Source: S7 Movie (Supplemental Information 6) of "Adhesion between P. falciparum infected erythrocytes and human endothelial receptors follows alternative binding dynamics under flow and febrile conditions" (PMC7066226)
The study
The authors pump human erythrocytes infected with Plasmodium falciparum (IEs) over cell layers carrying different receptors, at controlled shear stress and temperature, and track them. They compare IEs with and without knobs (surface protrusions).

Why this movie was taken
It belongs to the tests on HBEC-5i, a human endothelial line that displays chondroitin sulfate A (CSA). IT4-strain IEs, enriched for binding to HBEC-5i, flow over a layer of these cells in a channel slide. The label may mean knobless IEs, but knob status and temperature (22, 37 or 40 °C) are uncertain. Single panel, transmitted light, no fluorescent marker described. Shear stress in these tracked experiments was 0.9 dyn/cm² for 30 min, one image every 5 s; the analysed field is about 0.2 mm². No clock or scale bar is visible in the frames supplied.

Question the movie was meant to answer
How do infected erythrocytes behave on reaching the endothelial layer under flow, and do any attach, move along it or detach?

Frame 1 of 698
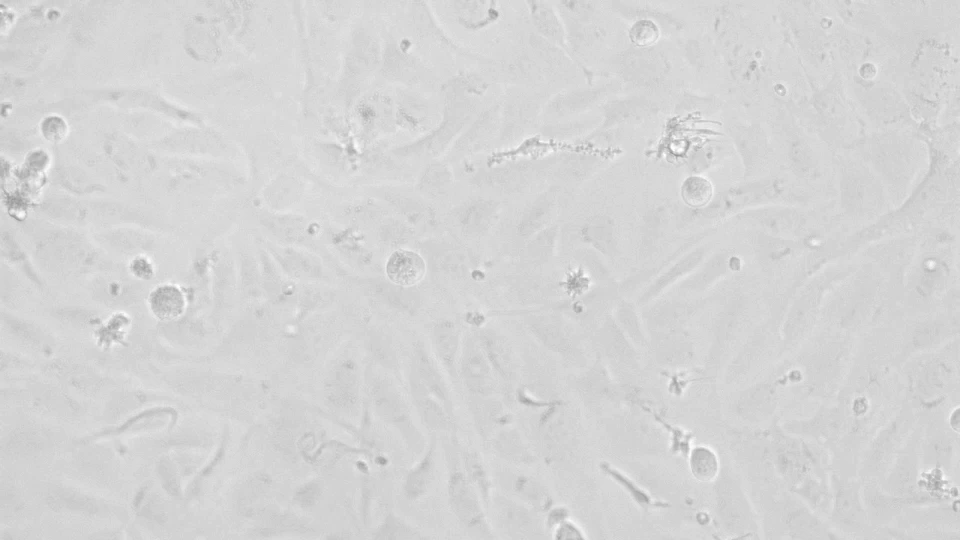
The system is a model of *P. falciparum* sequestration, in which mature parasites keep their host erythrocytes away from the spleen by anchoring them to vessel walls. HBEC-5i endothelial cells form the wall here and display chondroitin sulfate A (CSA) on their surface. In other work, CSA-binding IEs hold this glycan through VAR2CSA, a PfEMP1 protein that the parasite exports to the erythrocyte membrane. Knobs normally cluster and raise PfEMP1; without them, as this movie's label may imply, binding would probably rest on fewer or less well-presented contacts. Flow brings IEs to the layer but also drags on any bond, so the experiment asks whether an arriving cell passes by, rolls, stops or lets go.

At the start, the endothelial cells are spread into a nearly continuous layer, with faint elongated outlines and some visible nuclei. Several large spheres, far bigger than an erythrocyte, are probably endothelial cells that have rounded up in division or are detaching and dying. Spiky clumps are probably cell remnants or deposits. A few small, dark, compact bodies are near erythrocyte size, but one still image cannot separate bound IEs from debris. The surface is therefore largely unoccupied, and no adhesion can yet be claimed.

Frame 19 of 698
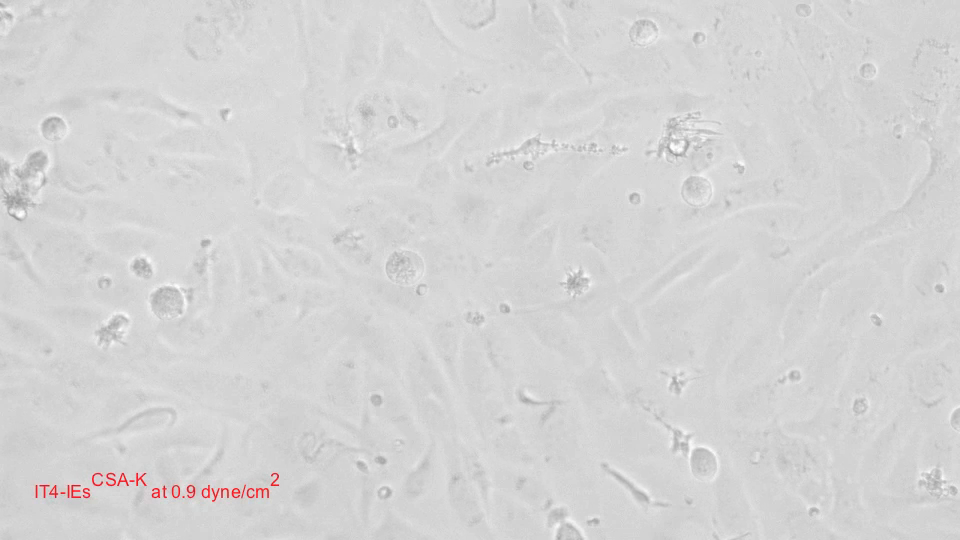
IEs are now travelling along the endothelial surface in one direction, and few of them stop. One can be followed from the upstream edge almost to the downstream edge in about six successive images, advancing roughly fifteen or more cell diameters, about 110 µm, per image. If images are 5 s apart, that is near 20 µm/s, several times slower than an unbound cell should drift beside the wall at this shear, so brief VAR2CSA–CSA bonds probably hold it back. Positions are therefore vacated because cells move on. They look discoid, edge-on or irregular, as expected if flexible cells flip near the wall, while fainter, blurred bodies are probably IEs passing above the layer.

Not every body passes. A few held position from the start and could be bound IEs or debris, and a small dark body reached the spread endothelium near the downstream edge at about frame 11–13 and has stayed there since, too briefly to call firm adhesion.

The label confirms IT4 IEs, "CSA-K" and 0.9 dyn/cm². It fits knobless cells: in other work, all examined IT4 IEs enriched on HBEC-5i at 37 °C lacked knobs (PMC7074740). The endothelial layer itself is unchanged.

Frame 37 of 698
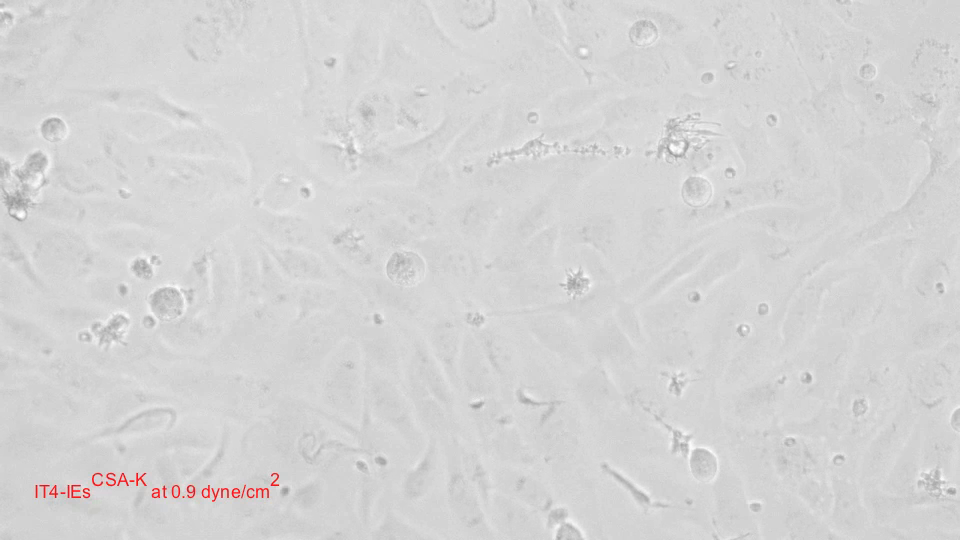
IEs continue to flip or roll along the endothelium, and most do not stop. Discoid cells matched between images advance in a common direction by about fifteen or more cell diameters per image and at unequal rates. If images are 5 s apart, free cells near the wall at this shear would clear the field between them, so this slower travel points to repeated adhesion. Probably VAR2CSA–CSA bonds form at the leading side while drag breaks those at the rear. The changing profiles, from disc to edge-on, fit flexible cells flipping as they go; elsewhere discoid trophozoite IEs flip, while near-spherical schizont IEs roll (PMC6269544).

The number of moving IEs rises briefly around frames 30–37, some of them beside the rounded endothelial cells and remnants. A small minority behave differently. The dark body that reached the spread endothelium near the downstream edge is still there, now looking like a doublet, so it is probably a firmly bound IE or a pair of them. One of the bodies fixed since the start shifts downstream by about a cell diameter around frame 21–23 and holds again, as expected of a bound IE that slips and re-attaches and not of debris. The endothelium is unchanged.

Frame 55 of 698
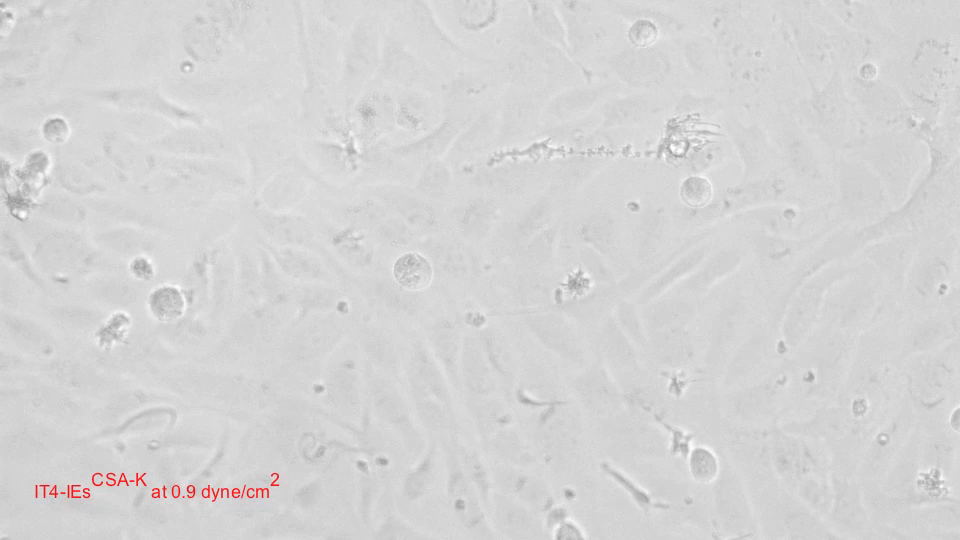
The IEs keep travelling along the endothelium without accumulating: fewer occupy the layer now than at frame 37, so the small rise I noted then was probably fluctuation in supply. Pairs of cells upstream of the central rounded endothelial cell can be tentatively matched downstream, advancing about ten or more cell diameters at unequal rates. This continues to fit rolling on short-lived VAR2CSA–CSA bonds, whose number probably differs between cells. IEs that lay beside another rounded endothelial cell have also gone, so contact there did not become lasting arrest. One IE now touches a spiky remnant, but it is too recent to call bound.

The central rounded endothelial cell has itself shifted slightly downstream, mostly midway through, about when a small body, probably an IE, appeared at its rim. It is probably weakly anchored and yielding to drag, with or without a push from that contact; the spread endothelial cells, flat and well attached, hold their positions.

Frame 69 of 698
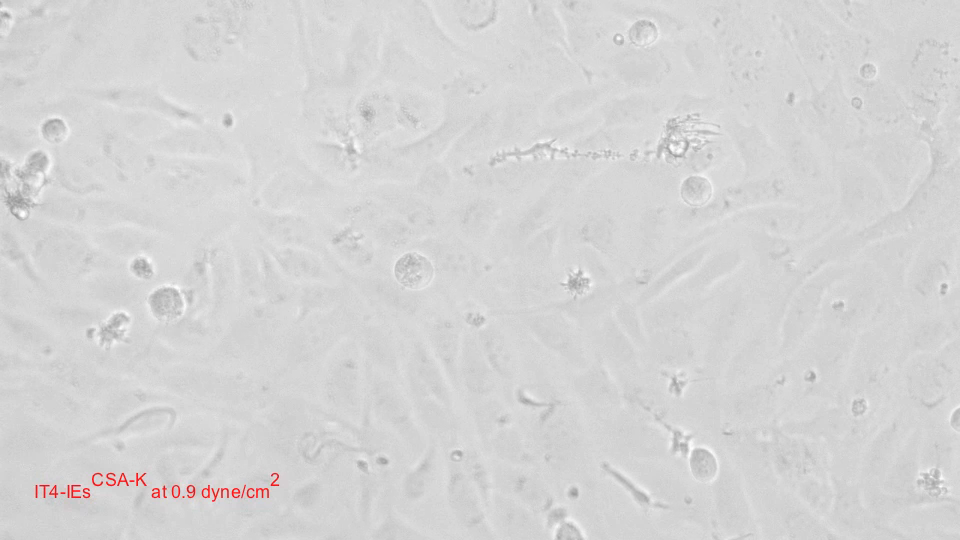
The IEs mostly continue to make short-lived contacts and move on, but one now holds on the spread endothelium itself. It settles beside an elongated dark cell at frame 55 and stays in place to frame 69, about seven images, although no remnant or rounded cell shelters it. Firm VAR2CSA–CSA binding is therefore possible on the intact layer, even if rare.

The IE touching the spiky remnant at frame 55 soon left it. Other IEs then met the central rounded endothelial cell and a second remnant, and both were gone a few frames later. These obstacles probably slow cells mechanically or offer a few weak bonds that drag soon breaks.

A mid-interval surge filled the downstream region with IEs, some apparently clustered, but the layer is now sparse again. Arrival therefore fluctuates, and a larger supply did not leave many more bound cells. New contacts beside a rounded endothelial cell and an upstream remnant are too recent to call adhesion.

The bodies already held on the layer stayed put through this passing traffic. The central rounded cell has barely shifted further despite being touched, which weakens the idea that IE contact pushed it.

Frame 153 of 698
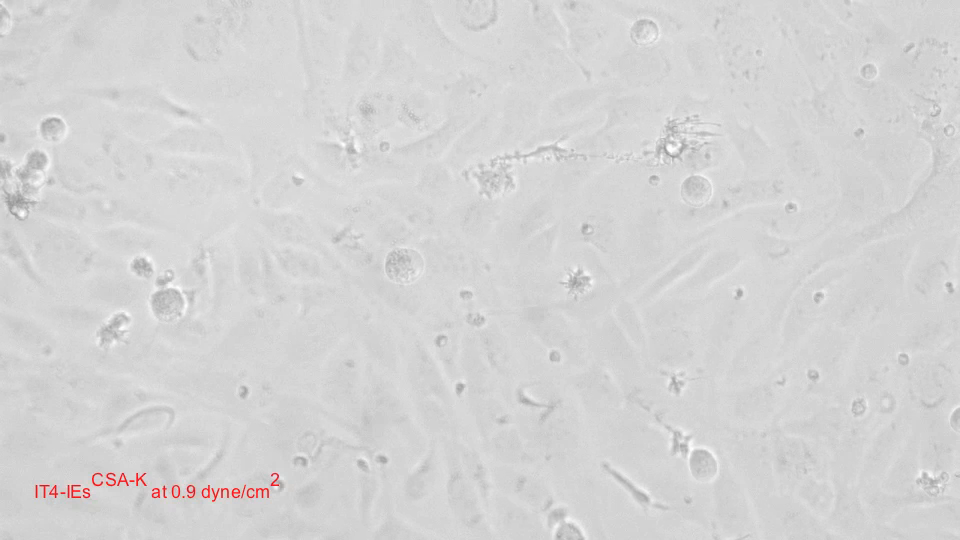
The IEs still mostly pass over the endothelium, with about twice as many in transit now as at frame 69, while holds last seconds to minutes. The IE bound on the spread endothelium since frame 55 kept its place until about frame 115 and was then gone, roughly two minutes if images are 5 s apart, so this bond was firm but reversible. Another IE lodged in the cleft between a rounded endothelial cell and the small granular cell beside it from about frame 117 to 137, then moved over the rounded cell and away. Moving IEs advance about 80 µm per image, somewhat less than in the first frames.

The clearer change is in the endothelium. A faint flat patch appears beside the long beaded remnant at about frame 93, contracts, and is a granular, knobbly mass by frame 111 that then stays put. This is probably an endothelial cell contracting and blebbing as it dies, though a cell fragment caught from the flow could look similar.

The central rounded cell stayed displaced downstream by about a fifth of its diameter until about frame 90, then returned to its starting place by about frame 130. It is therefore not being swept away: it probably remains tethered by a few elastic adhesions or retraction fibres.

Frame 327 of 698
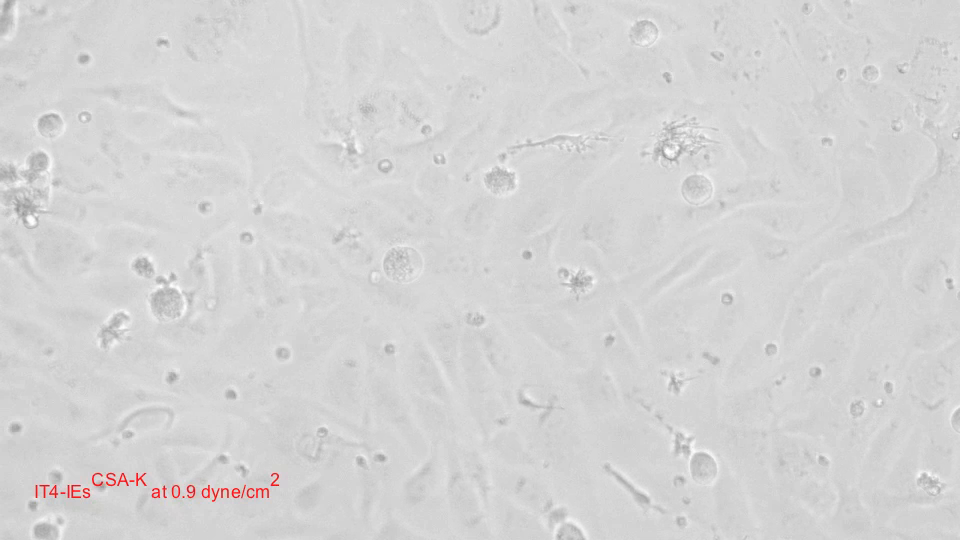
Probable IEs are now held for minutes at sheltered sites, while most still travel over the spread endothelium. Two lodge on the spiky remnant downstream of the central rounded cell: one at its lower side from about frame 187 to 239, the other at its upstream side from about frame 203, still there at 327. Both arrive from the flow as disc-shaped bodies, so they are captured IEs and not blebs of the remnant. A third enters the cleft between the rounded endothelial cell and the small granular cell beside it at about frame 209. It is joined by another and stays until about 283; an IE then rests on top of the rounded cell until about 333. At 5 s per image these stays last roughly two to five minutes. Shelter from drag, snagging or exposed glycans could each hold them.

Moving IEs become more numerous but also slower, about 55 µm per image against 80 before, so slower travel as well as supply now crowds the layer.

The knobbly mass has compacted into a rounder granular body, which favours a dying endothelial cell. Beads along the strand have disappeared, leaving a thin thread toward the larger spiky cell. The clump at the upstream edge shifts and spreads around frames 280–320, and another clump creeps in along the lower edge from about frame 239. The central rounded cell only rocks by less than a fifth of its diameter.

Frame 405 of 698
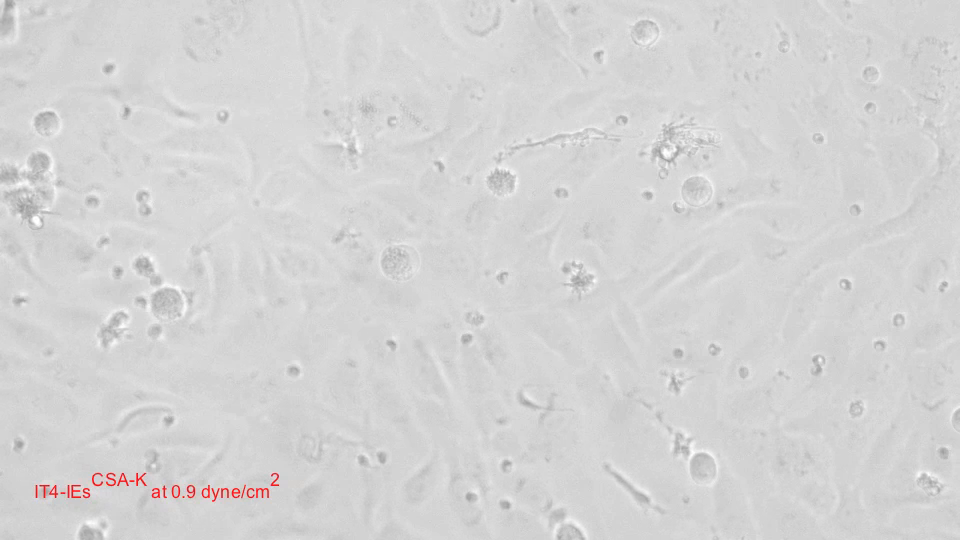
Most IEs still travel over the spread endothelium, but firm holding now occurs both beside a rounded cell and on the open layer. One IE meets the upstream rim of a rounded endothelial cell at about frame 353, slides to its lower flank by 359, and stays almost in place to 405, while others cross the cell's top and leave. It can be followed in every image, so it is one cell held for about two minutes at 5 s per image. Reduced drag near the bulky cell, perhaps with a few VAR2CSA–CSA bonds, could explain this. Another IE, or a touching pair, settles on flat endothelium near the upstream edge at about frame 391 and has not moved since, even when other IEs bump past it. Shelter cannot easily explain that stop, so probably its own bonds are strong enough.

Other obstacles hold cells only briefly: IEs bunched near a small star-shaped remnant around frame 379 have dispersed, and one that touched the central rounded cell at frame 366 moved on without displacing it. The IE on the other spiky remnant remains.

The compacted granular body stays compact and finely spiked. The main body of the beaded strand has been drawn farther downstream, with threads reaching toward the larger spiky cell, as expected if drag stretches membrane of a dying cell.

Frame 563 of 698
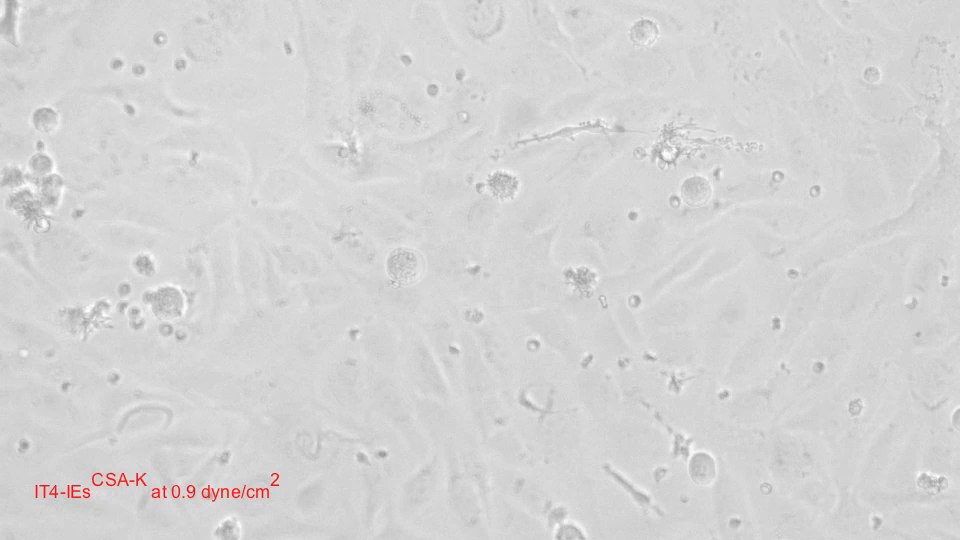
Most IEs still travel over the endothelium, but retention is no longer confined to damaged or rounded cells. A single IE settles on open, flat endothelium at about frame 467 and is still there at 563, creeping only about two cell diameters downstream, and the one that stopped near the upstream edge at frame 391 has also held throughout. A few IEs therefore form bonds that withstand this shear for minutes, while their neighbours move about 60 µm per image.

The crowded rounded endothelial cell holds a succession of IEs, each for up to minutes. The IE at its lower flank gives way to another at about frame 419–421, which stays until about 471. One attached to its upstream flank from about frame 423 leaves over the top at 505–509, and a new IE takes the same site by 517 and remains. Arrival and departure of discs there argue against a bleb of the endothelial cell. Further IEs crowd the cell around frames 519–545 and again near 563. Reduced drag at this site probably helps, perhaps with VAR2CSA–CSA bonds. On the spiky remnant, the long-held IE draws in toward the body of the remnant around frames 447–459.

Endothelial degeneration is spreading. Beside the branched remnant, a faint patch condenses from about frame 531 into a granular mass by 563, probably another cell or fragment blebbing. The larger spiky cell has extended a beaded strand downstream, as expected if drag draws out dying membrane.

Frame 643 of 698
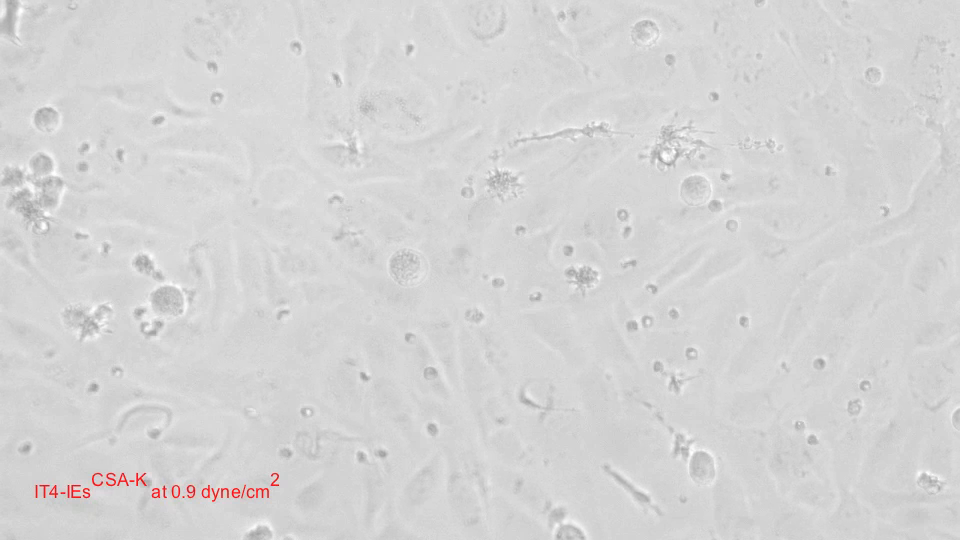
The moving IEs slow together across the layer around frames 605–630, to roughly half their earlier step, then speed up again by about 640. Because neighbours change speed in step, the flow itself, or the spacing of the images, probably varied; bonds of individual cells would not be expected to change at once. Slightly more IEs lie on the layer than at frame 563, and most are in new places.

A few stay bound on spread endothelium, and some let go. The IE that settled in the open at about frame 467 leaves by 615, after about five minutes at 5 s per image, and the dark doublet near the downstream edge, held since the first frames, is gone by 587. The IE near the upstream edge persists, a new one stops in the open at about frame 623, and another lodges under an arched endothelial fold from about 615. Attachment here is thus lasting but reversible. At the crowded rounded endothelial cell, the lower side stays occupied while its grouping changes, and the body at its upstream flank is gone by about 593, which makes a temporarily held IE likelier than a bleb.

Drag also displaces poorly anchored endothelial material. A granular clump at the lower edge creeps downstream by nearly its own diameter, and the beaded strand of the larger spiky cell now lies farther downstream with a gap behind it. The new granular patch beside the branched remnant has become more compact. The spread cells remain in place.

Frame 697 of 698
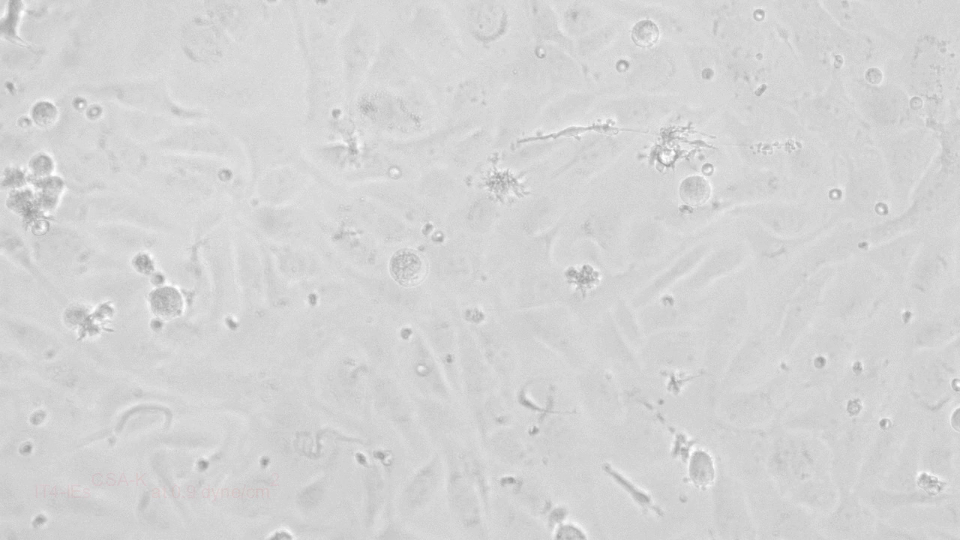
Most IEs end the movie as they began, moving over the endothelium, and the layer is somewhat sparser than at frame 643; a few cells attach and let go. At an arched fold, probably a raised endothelial edge, one IE stays until about frame 673 and leaves past the arch by 679, while a second arrives at 667 and is gone by 687. Shelter from drag probably delays them, perhaps with VAR2CSA–CSA bonds that later break. The IE that stopped on open endothelium at about 623 lets go around 661–663, after little more than a minute at 5 s per image.

Other holds last to the end. The IE on flat endothelium near the upstream edge has not left since about frame 391, roughly eleven minutes, and a disc-shaped body present from frame 1 is still attached after creeping only a few cell diameters. Neither lies beside a bulky cell, so shelter alone cannot explain them. At the crowded rounded cell, the lower cluster largely disperses, but one IE keeps its position from about frame 649 to 697.

The clump at the lower edge keeps creeping downstream. Overall, slow travel with rare stable arrest fits bonds that are usually too few to stop a cell, but this movie alone cannot attribute that to missing knobs or prove which receptor acts.

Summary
IEs reach the HBEC-5i surface and most travel along it downstream, while a small minority stop for minutes. Each source image fills about 2.25 file frames, so the file holds about 310 images, about 26 min at 5 s each, within the stated 30 min.

Moving IEs rise from about 20 per image at first to about 45–50 later. Their step falls from roughly 110 µm per image at the start to 80 µm by frames 69–240 and 35–65 µm after frame 240. The layer therefore fills through slower travel as well as greater supply. Even the early speed, about 20 µm/s, is well below expected free drift at the wall, so short VAR2CSA–CSA bonds probably slow the cells. Speed also fluctuates together across the field, notably around 605–630, which points to flow or image timing and not to individual bonds.

Arrest occurs on spread endothelium: one IE from 55 to 115, another from 467 to 613, one from 391 to the end, one from 623 to about 661, and a doublet from 13 to about 583. Others are held at a spiky remnant (203 to about 447), in a cleft (209–283), against a rounded cell, and under an arched fold (615–677).

Spread endothelial cells held, while poorly anchored ones rearranged: a granular mass formed by 111, an upstream clump shifted around 280–320, a lower clump crept downstream from 239, and beaded strands were drawn downstream.

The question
The movie answers it. IEs reach the layer, move along it by slow flipping or rolling, and a few attach and later detach. Stable arrest on intact cells is rare but real, lasting from about a minute to over ten minutes. Most holding sites release their cell.

A companion movie of knobbed IEs (labelled CSA+K, also 0.9 dyn/cm²) shows many IEs fixed on the spread cells and increasing in number. That fits knobs strengthening arrest, although one movie of each kind, with different starting densities, cannot prove it. Without CSA blocking, the receptor also remains unproven. In other work, all examined IT4 IEs enriched on HBEC-5i at 37 °C were knobless (PMC7074740), which fits the label.

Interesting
1. Slow travellers and arrested IEs share the same surface and shear. The arrested few may carry more VAR2CSA, or the endothelium may have patches rich in CSA. Confidence that both behaviours occur is high; the cause is open. Staining VAR2CSA and CSA, then testing whether new IEs stop at old sites, would separate these.

2. The central rounded endothelial cell moves downstream by a fifth of its diameter by frame 61 and is back by about 130. It probably remains elastically tethered. I am sure of the return, less of the cause. Imaging actin and focal adhesions while stepping the flow would test it.

3. IEs also linger beside raised or damaged cells, and a cleft or flank is refilled after its occupant leaves. Such sites could shelter cells from drag or expose extra ligands, seeding retention in injured vessels. Confidence is moderate. Soluble CSA, uninfected erythrocytes and inert obstacles would separate adhesion from mechanical trapping.

